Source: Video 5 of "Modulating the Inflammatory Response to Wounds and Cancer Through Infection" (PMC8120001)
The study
The authors film innate immune cells in living, anaesthetised zebrafish larvae near skin wounds or early cancer (pre-neoplastic) cells, with or without bacterial infection, and measure their behaviour with automated tracking software.

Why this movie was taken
It compares cancerous larvae, Tg(kita:HRASG12V-GFP;lyz:DsRed;mpeg1:nls-Clover), injected systemically (caudal vein) at 2 days post-fertilisation with control medium (left column) or non-pathogenic E. coli (right column). The flank is filmed 2 days after injection (2dpi), at 4 days post-fertilisation. Top row: confocal images with neutrophils in magenta, pre-neoplastic cells (PNCs; HRASG12V-GFP goblet cells) as large green cells and macrophage nuclei as small green objects; the grey background is probably brightfield. Middle row: software outlines of neutrophils (magenta/purple) with tracks. Bottom row: outlines of macrophage nuclei (green) with tracks. White lines are clone margins; the meaning of track colours is not stated. One frame per 2 min; printed clock 0 to 90 min. No scale bar in the frames.

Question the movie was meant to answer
How do neutrophils and macrophages move and interact with pre-neoplastic cells in control and systemically infected larvae, and do the two conditions differ?

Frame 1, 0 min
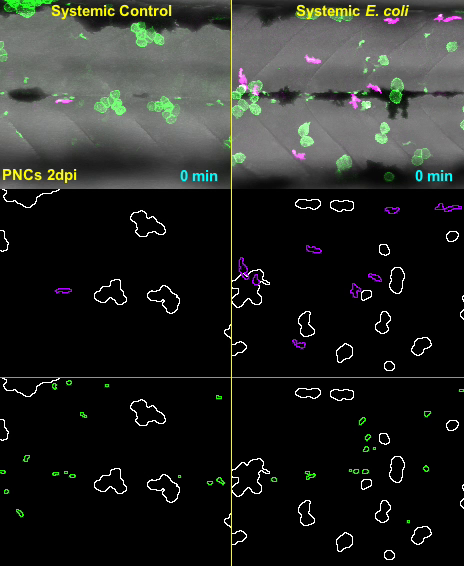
In the flank skin of these larvae, goblet cells carrying oncogenic HRAS form pre-neoplastic clones, which innate immune cells patrol. In earlier zebrafish work, such cells attract neutrophils and macrophages through wound-like signals, chiefly hydrogen peroxide (PMC3001901). Neutrophils (lyz:DsRed) crawl quickly by repeatedly extending and retracting protrusions, whereas macrophages, seen here only by their nuclei (mpeg1:nls-Clover), usually move more slowly and can engulf cells or debris. The experiment asks whether a bloodstream challenge with harmless E. coli two days earlier changes how these cells move and meet the clones.

At the start, neutrophils are more abundant in the infected larva: about eight lie across its flank, against one near the midline in the control. Emergency granulopoiesis could explain this, because E. coli injected into the blood at the same age expands larval neutrophils to a peak 2 to 4 days later (PMC5105072). However, the study's matching healthy-skin movie opens with three neutrophils in the control and two in the infected larva, so infection alone need not fill the flank, and one larva per condition leaves individual variation open. Several infected-side neutrophils are elongated or branched, consistent with crawling, and two touch a clone; the control neutrophil touches none. Macrophage numbers look similar, many along the horizontal midline. The pre-neoplastic cells are mostly clustered in the control but include more singles and pairs in the infected larva, which gives neutrophils more separate targets.

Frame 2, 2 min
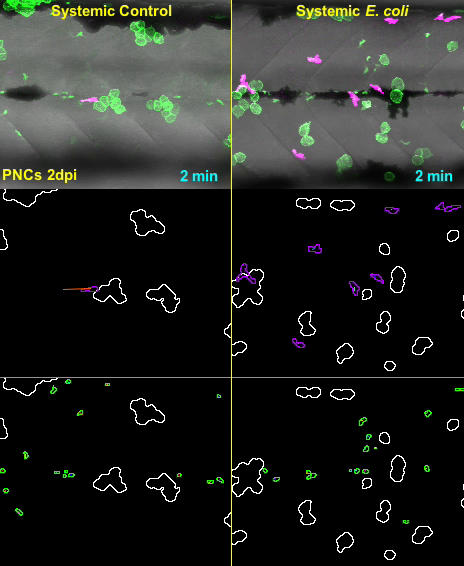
The control larva's lone neutrophil is migrating fast and has reached a clone. It slid along the horizontal midline by more than two pre-neoplastic cell widths in 2 min, in a nearly straight line, and its front now touches the nearest cluster. This suits a polarised cell with actin pushing the front and myosin pulling up the rear. Attraction by the clone is possible, but the midline tissue may simply be guiding it, and one step cannot separate the two.

The infected larva's neutrophils mostly remodel in place. The branched midline cell has drawn in its arms and become elongated, while two neutrophils at the large clone now meet in an arch over its edge and share one outline, so the lower count there is not a lost cell. They are probably probing or held by local contacts.

Macrophage nuclei barely shift in either larva. The one newly outlined beside that large clone was probably merged into the clone's margin before, rather than newly arrived.

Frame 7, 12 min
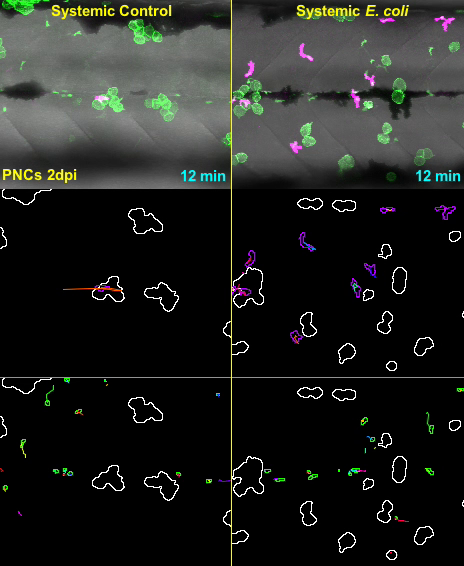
The control neutrophil is now patrolling the clone instead of passing through. It crossed the cluster, pushed out of its far side at about 8 min, then reversed and retraced its path to the near side, probably rebuilding its actin-rich front at the opposite end. The reversal could mean attraction or adhesion at the clone. It cannot show this alone: in the study's healthy-skin movie, a control neutrophil also dashes along the midline for about 10 min and then turns back, with no clone there.

In the infected larva, the two neutrophils that met at the large clone have separated: one crawled off the clone, while the other moved in among its cells. At the midline, the upper neutrophil has climbed dorsally away from its neighbour. Another, farther ventral, reached a pre-neoplastic pair by about 8 min and now lingers close beside it, branched. Neutrophils here therefore gain and lose contacts within minutes.

Most midline macrophage nuclei stay put, but a few elsewhere in both larvae have drifted steadily, one in the infected larva toward a pre-neoplastic pair, so the population mixes resident-like and migrating cells. The clones show no clear loss of cells.

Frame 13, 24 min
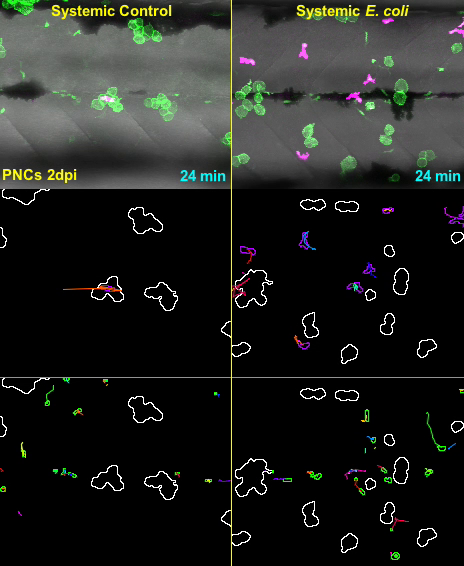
In the infected larva, a single pre-neoplastic cell low on the flank is probably dividing. This round cell elongated at 20 to 22 min, and by 24 min a second, smaller and dimmer body lies against it; a neighbour emerging from another depth is possible. The software briefly outlines it as a macrophage, but it is the same round cell seen from the start. No neutrophil touches it.

The neutrophils are splitting into cells that stay with clones and cells that leave. The control neutrophil has moved back into the middle of its clone, where it makes short displacements instead of its earlier dash. Local adhesion or a short-range signal could confine it, but neutrophils also pause like this along the midline of healthy skin in the companion movie.

In the infected larva, the neutrophil inside the large clone shuttled among its cells, then disappeared between 22 and 24 min, probably crawling out of view. Its former partner moved farther away, so that clone has no visible neutrophil. The one beside the pre-neoplastic pair slid just below it, elongating then curving. Contact is thus reversible.

Macrophages seem more mobile in the infected larva: elongated nuclei appear around a small midline pre-neoplastic cell, and another has moved beneath a pair. Most control nuclei barely move.

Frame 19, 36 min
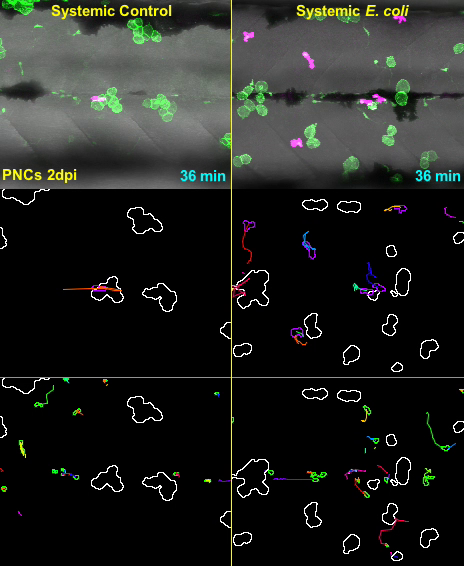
In the infected larva, two neutrophils have converged on one small pre-neoplastic cell at the midline. The upper one crawled back down and met its neighbour by about 32 min. Both now lie against that cell, the nearer one overlapping it from 34 min, where elongated macrophage nuclei had already gathered. Tiny bright specks now lie beside the cell, possibly shed debris. The target, or cells already beside it, may be releasing attractant; in zebrafish wounds, clustering neutrophils recruit others with leukotriene B4 (PMC7372224). Chance meeting in midline tissue remains possible.

The neutrophil below the pre-neoplastic pair climbed back to press against it at 28 to 34 min, then rounded up just off its side. The one that left the large clone keeps moving away, and the neutrophils near the dorsal-posterior corner have crawled out of view, so attraction is not uniform and the flank now holds fewer neutrophils.

The control neutrophil has shifted to its clone's entry side without leaving.

One infected-side macrophage ran along the midline to join other nuclei, while the one beneath a pair moved off ventrally, toward the low pre-neoplastic cell. That cell keeps two bodies with a bright boundary between them, consistent with division. The rounded cell of the ventral-posterior trio has begun to elongate at 36 min.

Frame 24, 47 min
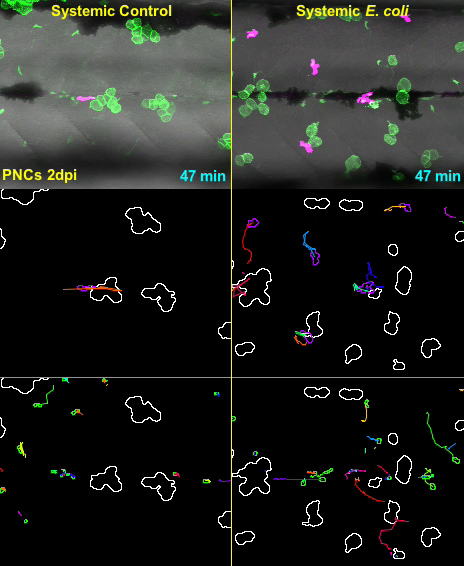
A pre-neoplastic cell in the infected larva's ventral-posterior trio divides. Rounded at 34 min, it elongated at 36, gained a membrane across its middle at 38, and by 41 min has become two cells, so the trio now has four. No neutrophil touches it. The clones can therefore grow while immune cells patrol nearby; in earlier work, myeloid contacts and factors such as prostaglandin E2 promote pre-neoplastic growth (PMC4585460), but nothing here links this division to them.

Macrophages transfer between targets within minutes. One elongated nucleus near the small midline cell migrated ventrally from about 36 to 43 min and reached the nearest pair, where it stays against the upper cell; the software merges it with the clone. The nucleus that earlier left that pair has reached the two-bodied cell low on the flank by about 47 min. Attraction is plausible but unproven.

Of the two midline neutrophils, one kept overlapping the small cell. The other stretched along the midline at 38 to 41 min, stopping just short of the neighbouring large cells, then recoiled, leaving both against the target. The neutrophil near the ventral pair drifted slightly off, then regained contact by about 43 min. The one that left the large clone has nearly stalled.

The control neutrophil has slowly backed out along its entry route, elongated, with only one end touching the clone. Most control macrophages barely moved.

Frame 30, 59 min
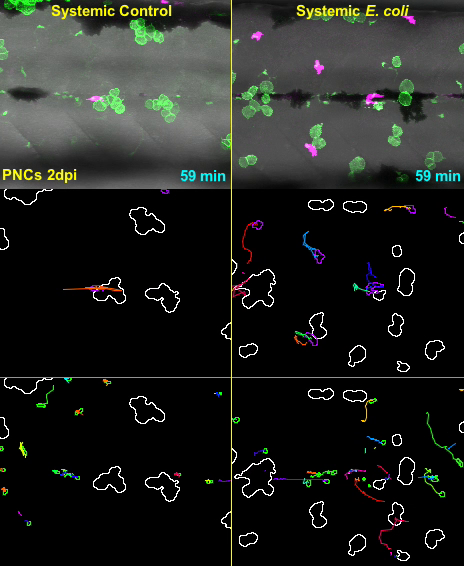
The control neutrophil has reversed again and re-engaged its clone, so the weakening contact I described was only a temporary retreat. It advanced from its one-ended contact, shortened from a stretched cell into a compact one, and by about 55 min sat against the clone's entry edge. Repeated returns fit a local attractant or adhesion, but a neutrophil in the healthy-skin movie also shuttles along one stretch of midline without a clone, so the tissue itself may hold it. A second control neutrophil shows at the dorsal margin at 59 min, and only its edge is in view.

In the infected larva, the two midline neutrophils have reshaped into an arch whose lower limb still touches the small pre-neoplastic cell, probably spreading protrusions around their target. The neutrophil at the ventral pair keeps its contact without moving along it, and the more dorsal neutrophils move little beyond the drift, so attached and free cells have slowed together.

One infected-side macrophage migrated ventrally away from the posterior midline group, and another slid along the large clone's dorsal edge. The nucleus beside the two-bodied cell low on the flank stays there. Control macrophages stayed nearly still. No clone visibly lost cells, so contact need not mean rapid killing.

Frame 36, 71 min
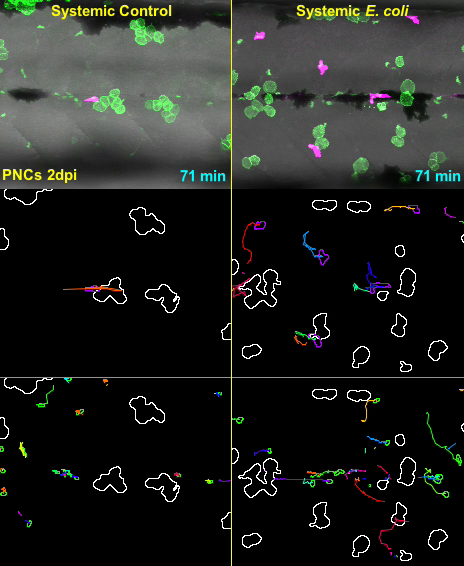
The midline neutrophils in the infected larva have let go of the small pre-neoplastic cell. The limb that touched it withdrew at about 61 to 65 min, leaving a gap of roughly a third of a cell width that persists, and the pair shifted onto the midline. By 69 to 71 min they lie stretched toward the neighbouring large pre-neoplastic cells, without reaching them. This is probably actin-driven probing by one neutrophil or both, since they share one outline. The target persists, irregular in outline. The bright specks beside it are far smaller than macrophage nuclei, so they may be debris; earlier work saw neutrophils take pieces from such cells (PMC3001901), but no uptake is visible here.

The neutrophil at the ventral pair remodels its edges but keeps contact. Other infected-side neutrophils and most macrophages mainly shift with the tissue, so migration remains subdued. The large clone keeps its seven cells even though its software outline opens, and the clone that divided keeps its four.

The control neutrophil has stretched and slipped back again, one end near its clone, consistent with a loose, fluctuating hold. The second control neutrophil left view by 61 min, so it was no lasting recruit.

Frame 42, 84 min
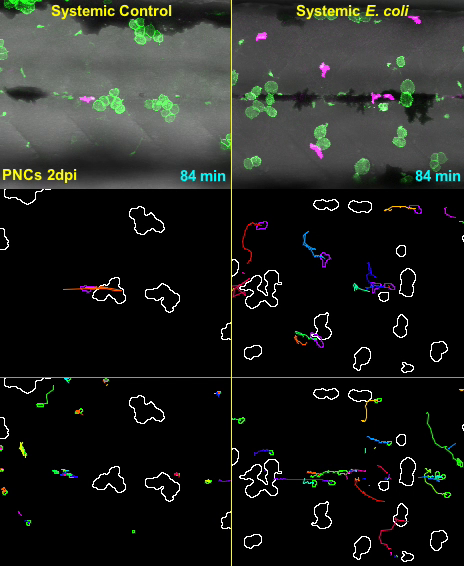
The two midline neutrophils in the infected larva are separating. They stretched farther along the midline, and by 82 to 84 min a visible gap divides them into two bodies. One stays above the small pre-neoplastic cell, close by but not touching it. The other lies farther along the midline, between that cell and the neighbouring large pre-neoplastic cells, which it approached to within about a cell width without reaching them. The two neutrophils therefore respond differently to the same surroundings, and midline tissue may guide the one that advances. The small cell persists, so neither the earlier overlap nor the neutrophils' long stay nearby has visibly removed it.

The control neutrophil has slipped slightly farther back and thickened, keeping at most an edge contact with its clone. The neutrophil at the infected larva's ventral pair elongates but remains attached.

Macrophages hardly migrate in either larva; the nucleus beside the two-bodied cell low on the infected flank still holds its place. The new faint outline low on the control flank is too small and isolated to count as an arrival.

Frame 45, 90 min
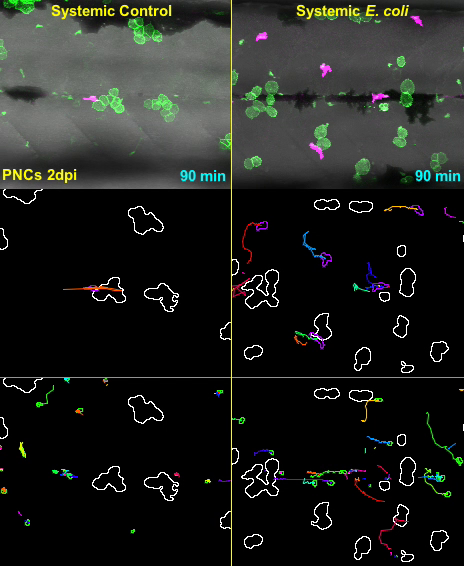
The two midline neutrophils in the infected larva have come back together, so the separation I described at 84 min was only brief, or a thin bridge between their bodies was too dim to outline. By 86 min they share one outline again, and by 90 min the outlying part has drawn back into a compact mass on the midline, dorsal to the small pre-neoplastic cell and still not touching it. Rear contraction, neutrophil-to-neutrophil adhesion or a local attractant could explain the recoil. The small cell persists.

The control neutrophil has also reversed, sliding toward its clone until its leading end meets the edge cell. Both larvae therefore show repeated probing and return.

The neutrophil at the ventral pair holds its contact, and macrophages barely move; the nucleus newly outlined beside the large clone was probably merged with its margin. Over 90 min, the infected larva had more neutrophils, more simultaneous contacts and some longer macrophage journeys. No clone visibly lost cells, and in the infected larva one pre-neoplastic cell divided and a second probably did. One larva per condition cannot show that infection caused these differences.

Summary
Neutrophils in these larvae survey HRAS-driven pre-neoplastic clones by crawling, contacting and detaching, while macrophages mix near-stationary and migrating cells. At 0 min the control flank held one neutrophil and the infected flank about eight, of which six remained in view after about 32 min. The control neutrophil raced along the midline to a clone by 2 min, crossed it by 8 min, reversed by 12 min, then repeatedly backed off and returned until 90 min. In the infected larva, two neutrophils left the large clone by about 24 min, one of them going out of view. Two others converged on a small midline pre-neoplastic cell by 32 to 36 min, stayed in contact until about 61 min, then moved slightly off but remained nearby. Another held a ventral pair continuously from about 43 min. One macrophage nucleus travelled from the midline cell to a neighbouring pair between 36 and 43 min, and another travelled from that pair to a two-bodied cell low on the flank by about 47 min. No clone clearly lost cells. Instead, one infected-side pre-neoplastic cell divided at 34 to 41 min and another probably did from 20 to 24 min, both without a neutrophil touching them.

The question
The movie answers partly. It shows how the cells behave: neutrophils engage clones reversibly (control, 12, 47, 71 and 90 min; infected midline cell, 32 to 61 min), and some contacts last (infected ventral pair, 43 to 90 min). The two larvae differ: the infected one has more neutrophils, more simultaneous contacts and some longer macrophage tracks (0, 36 and 47 min), although tissue drift of about one and a half cell widths lengthens some of its tracks. Macrophage numbers look similar. Systemic E. coli expands larval neutrophils over this period (PMC5105072), but the study's healthy-skin movie shows no such excess on the infected flank. The control neutrophil made the fastest dash, so infection did not obviously speed individual neutrophils. With one larva per condition and essentially one control neutrophil, the movie cannot show that infection caused the differences.

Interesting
1. Two pre-neoplastic cells in the infected larva seem to divide within 90 min, while none in the control visibly does. In earlier work, neutrophil contact and prostaglandin E2 raise pre-neoplastic proliferation (PMC4585460), yet neither cell was touched by a neutrophil here; a macrophage reached one only afterwards. Confidence is high for the trio division, moderate for the ventral one, low for any link to infection. Counting divisions with a nuclear marker in many larvae, with and without myeloid cells, would test it.

2. Neutrophils and macrophages gathered at one small, irregular midline pre-neoplastic cell, and fine specks lay beside it from about 34 min. It may be damaged and releasing attractant. Confidence is moderate for the clustering, low for the cause. An apoptosis or membrane-integrity reporter, or laser damage to a single cell, would test it.

3. The control neutrophil shuttled along one straight line through and beside its clone. Midline tissue probably sets the path, because a neutrophil in the healthy-skin control also dashes along the midline, turns back and lingers without any clone. Whether the clone limits the range is open. Comparing clones on and off the midline, and tracking neutrophils after clone ablation, would separate these.

4. After about 47 min, four trackable infected-side neutrophils, three free and one attached to the ventral pair, slowed three- to fivefold once drift was removed. Slowing of attached and free cells together suggests a shared cause such as light exposure or anaesthesia more than a fading local signal. Confidence is high for the slowing, low for the cause. Reduced illumination and delayed imaging starts would help.

